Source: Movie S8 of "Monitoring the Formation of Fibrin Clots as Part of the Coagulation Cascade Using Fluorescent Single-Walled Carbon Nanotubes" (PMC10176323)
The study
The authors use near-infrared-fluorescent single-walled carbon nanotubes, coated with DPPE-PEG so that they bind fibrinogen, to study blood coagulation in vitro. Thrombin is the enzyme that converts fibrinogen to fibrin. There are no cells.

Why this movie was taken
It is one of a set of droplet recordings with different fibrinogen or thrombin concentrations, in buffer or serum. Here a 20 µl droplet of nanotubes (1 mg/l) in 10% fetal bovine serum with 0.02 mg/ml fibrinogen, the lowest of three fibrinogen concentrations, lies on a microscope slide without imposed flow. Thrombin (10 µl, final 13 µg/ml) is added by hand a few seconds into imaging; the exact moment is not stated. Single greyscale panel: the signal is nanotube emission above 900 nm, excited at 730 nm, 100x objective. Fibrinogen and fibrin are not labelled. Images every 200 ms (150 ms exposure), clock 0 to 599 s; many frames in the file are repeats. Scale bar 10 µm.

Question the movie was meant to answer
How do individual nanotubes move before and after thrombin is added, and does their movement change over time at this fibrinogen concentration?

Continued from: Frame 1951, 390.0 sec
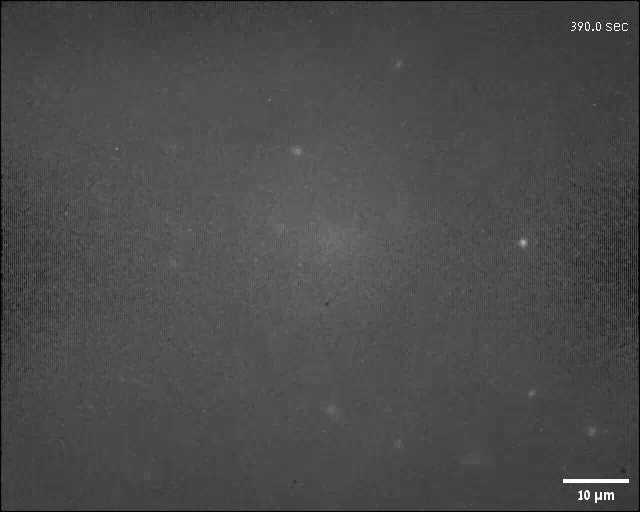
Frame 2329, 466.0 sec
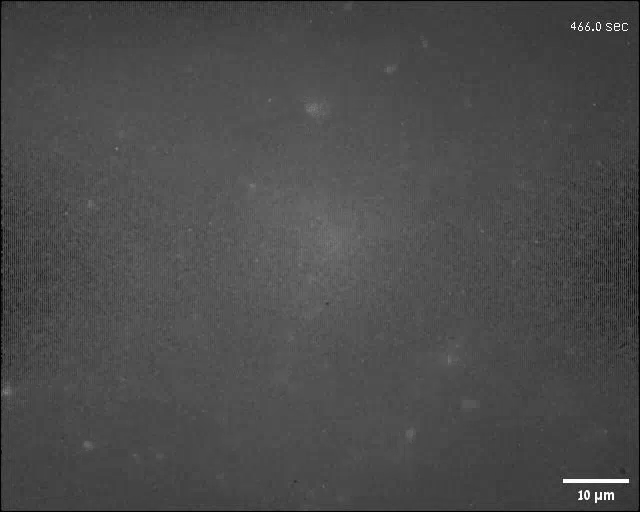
Nanotubes remain unpinned about 440 seconds after the presumed thrombin addition, so fibrin has still formed no holding mesh in view. The bright tube or bundle of 390 seconds keeps wandering by 1 to 3 µm per second until 398, then leaves focus. Over its 25 seconds in view it moves as if diffusing at about 1.1 µm²/s without ever settling. All linked tubes in this interval give about 1.6 µm²/s (1.2 to 2), so there is no added drag since the earlier minutes.

Two places attract attention when sampled 12 to 13 seconds apart, but neither holds a slow tube. To the upper left of the central glow, spots at 428, 440 and 453 seconds lie within a few micrometres, yet nothing is in focus there for several seconds between each. Low on the right, spots at 440, 453 and 466 seconds also lie close, but a tube there moves about 3 µm in the first second, tubes come and go until 453, and the place is empty from 455 to 459. Successive mobile tubes explain both.

The broad, hazy patch above the glow at 466 seconds was absent at 453 and is probably a defocused tube or small bundle, not growing fibrin.

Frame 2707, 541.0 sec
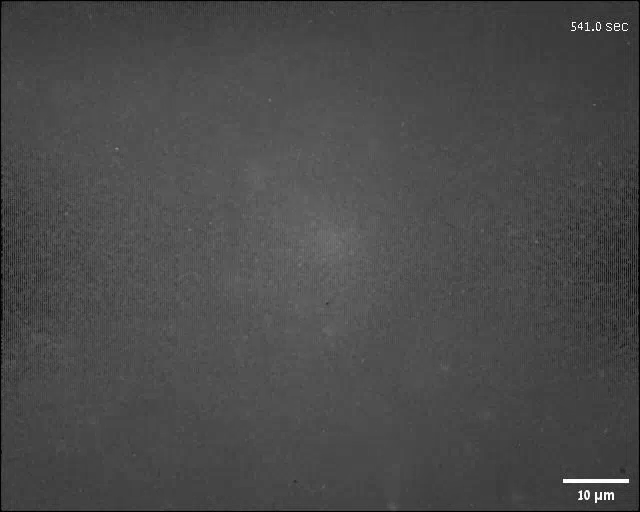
Nanotubes remain unpinned about 515 seconds after the presumed thrombin addition, so any fibrin made from the scarce fibrinogen has still formed no mesh that holds them in view. Different tubes follow one another through focus: a bright one at left at 516 seconds, for example, is gone by 529. Linked from second to second, they diffuse at about 1.5 µm²/s (1 to 2.3), the same as in the interval before, so no added drag is detected. Spots near the glow and near the top that lie about 7 µm apart between 516 and 529 seconds cannot be identified as single tubes over such a gap.

At 541 seconds very few tubes are in focus, though the diffuse emission is unchanged. An average of seven bright tubes per second, varying by chance, gives such sparse moments, and 537 seconds is equally sparse with more tubes present between. Chance turnover is therefore enough; neither a focal shift nor loss into clots is needed. Capture within view should leave fixed tubes, and none is present.

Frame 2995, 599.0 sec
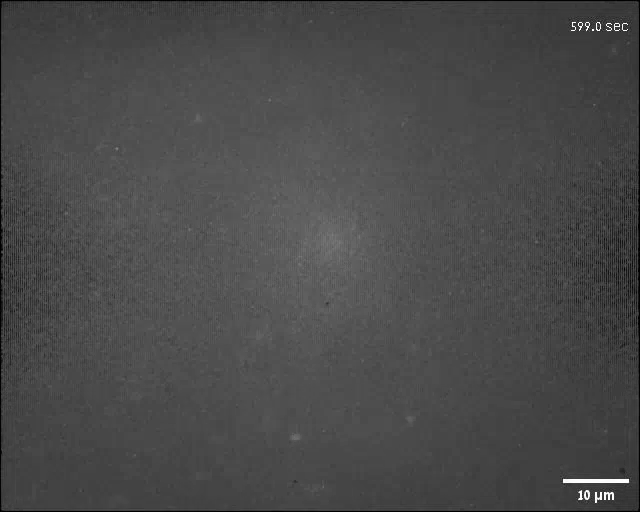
At the end of the recording, about 575 seconds after the presumed thrombin addition, nanotubes still move through the liquid, so the scarce fibrinogen has yielded no mesh that holds them in view. Several tubes are back in focus within a second of the sparse view at 541, so that was chance turnover, not loss into clots.

A bright tube just below the central glow can probably be followed from 578 to 589 seconds, when it lies about 12 µm below its position at 580. It fades and sharpens as it moves 0.5 to 5 µm per second, which implies roughly 1.6 µm²/s. A hazy group further below the glow at 580 breaks into separately moving spots within two seconds, so it was not a captured patch.

Across this last minute, linked tubes diffuse at about 1 µm²/s (0.4 to 1.7), perhaps slower than before, but few tubes contribute and the ranges overlap. Slight drag from fibrin oligomers is possible; firm capture is not seen. Thrombin has probably cleaved the fibrinogen, leaving oligomers or sparse fibres too few to restrain tubes. Fibrin outside this focal layer remains possible.

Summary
This cell-free system tests whether thrombin can turn very dilute fibrinogen into fibrin that holds nanotubes. From other work, thrombin removes fibrinopeptides, and the exposed knobs let monomers assemble into protofibrils and then a gel. Only nanotubes are visible, so fibrin must be inferred from their motion. From 0 to 23 seconds the tubes moved freely. Between 23 and 25 seconds nearly all distinct tubes vanished and diffuse emission fell, probably because the thrombin addition stirred and diluted the droplet; five companion droplets show a similar drop at 22 to 26 seconds. Tubes returned unevenly from 26 to 29 seconds and fast flow had died down by 34, but the diffuse emission rose by a third to a peak at 57 to 60 seconds and settled only by about 95, so the droplet was probably still redistributing. From 30 to 540 seconds, tubes linked second by second diffused at roughly 1 to 4 µm²/s with no sustained downward trend, and none was lastingly held through 599 seconds. Roughly 60 nM fibrinogen, or less after dilution, probably yields oligomers or fibres too sparse to trap tubes.

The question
Nanotubes move freely before the presumed addition (0 to 23 seconds), are briefly disturbed (24 to 29 seconds), then move freely again with no visible lasting capture. A bright tube followed every second from 373 to 398 seconds, at about 1.1 µm²/s, shows this best. After the addition only 1 to 2% of bright tubes lie within half a micrometre of their place a second later, whereas in two companion droplets, where tubes do become fixed, this reaches roughly half to three quarters. Movement is therefore not clearly changed from about 100 to 540 seconds; the last minute may be slightly slower (about 1 µm²/s), but the ranges overlap. In other work, clotting cut diffusion from 8.9 ± 7.8 to about 0.0002 µm²/s (PMC11492180), and nothing like that occurs here. The speed before the addition is too poorly determined to exclude a modest change, linking favours slower, brighter tubes, the addition time is inferred, and only one focal layer is seen.

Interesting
First, diffuse emission fell to about half, rose from 36 to 60 seconds, then sank again, while tubes in focus did not increase. The changes are clear, their cause is not: returning nanotube-rich liquid out of focus, droplet depth, focus, stray light or altered nanotube emission. Similar rebounds in two companion droplets favour a handling effect. Adding thrombin-free buffer, with depth scans and dark controls, would separate these.

Second, bright tubes in focus fell from about eleven per second at 60 to 90 seconds to seven by 240 to 300 and six at the end. Adsorption to surfaces, slow focal drift, redistribution or clots forming elsewhere could cause this; confidence in any cause is low. Individual sparse moments, such as 541 seconds, are chance. Depth scans of a sealed droplet with labelled fibrinogen would locate the missing tubes and any fibrin.

Third, tubes that seem slow at samples 12 seconds apart (289 to 314 and 428 to 466 seconds) prove to be successive mobile tubes when seen every second. Only the possible slowing after 541 seconds remains as a hint of fibrin oligomers on tubes, with low confidence. A longer recording tracked every 200 ms, with and without the knob-blocking peptide GPRP, would test it.

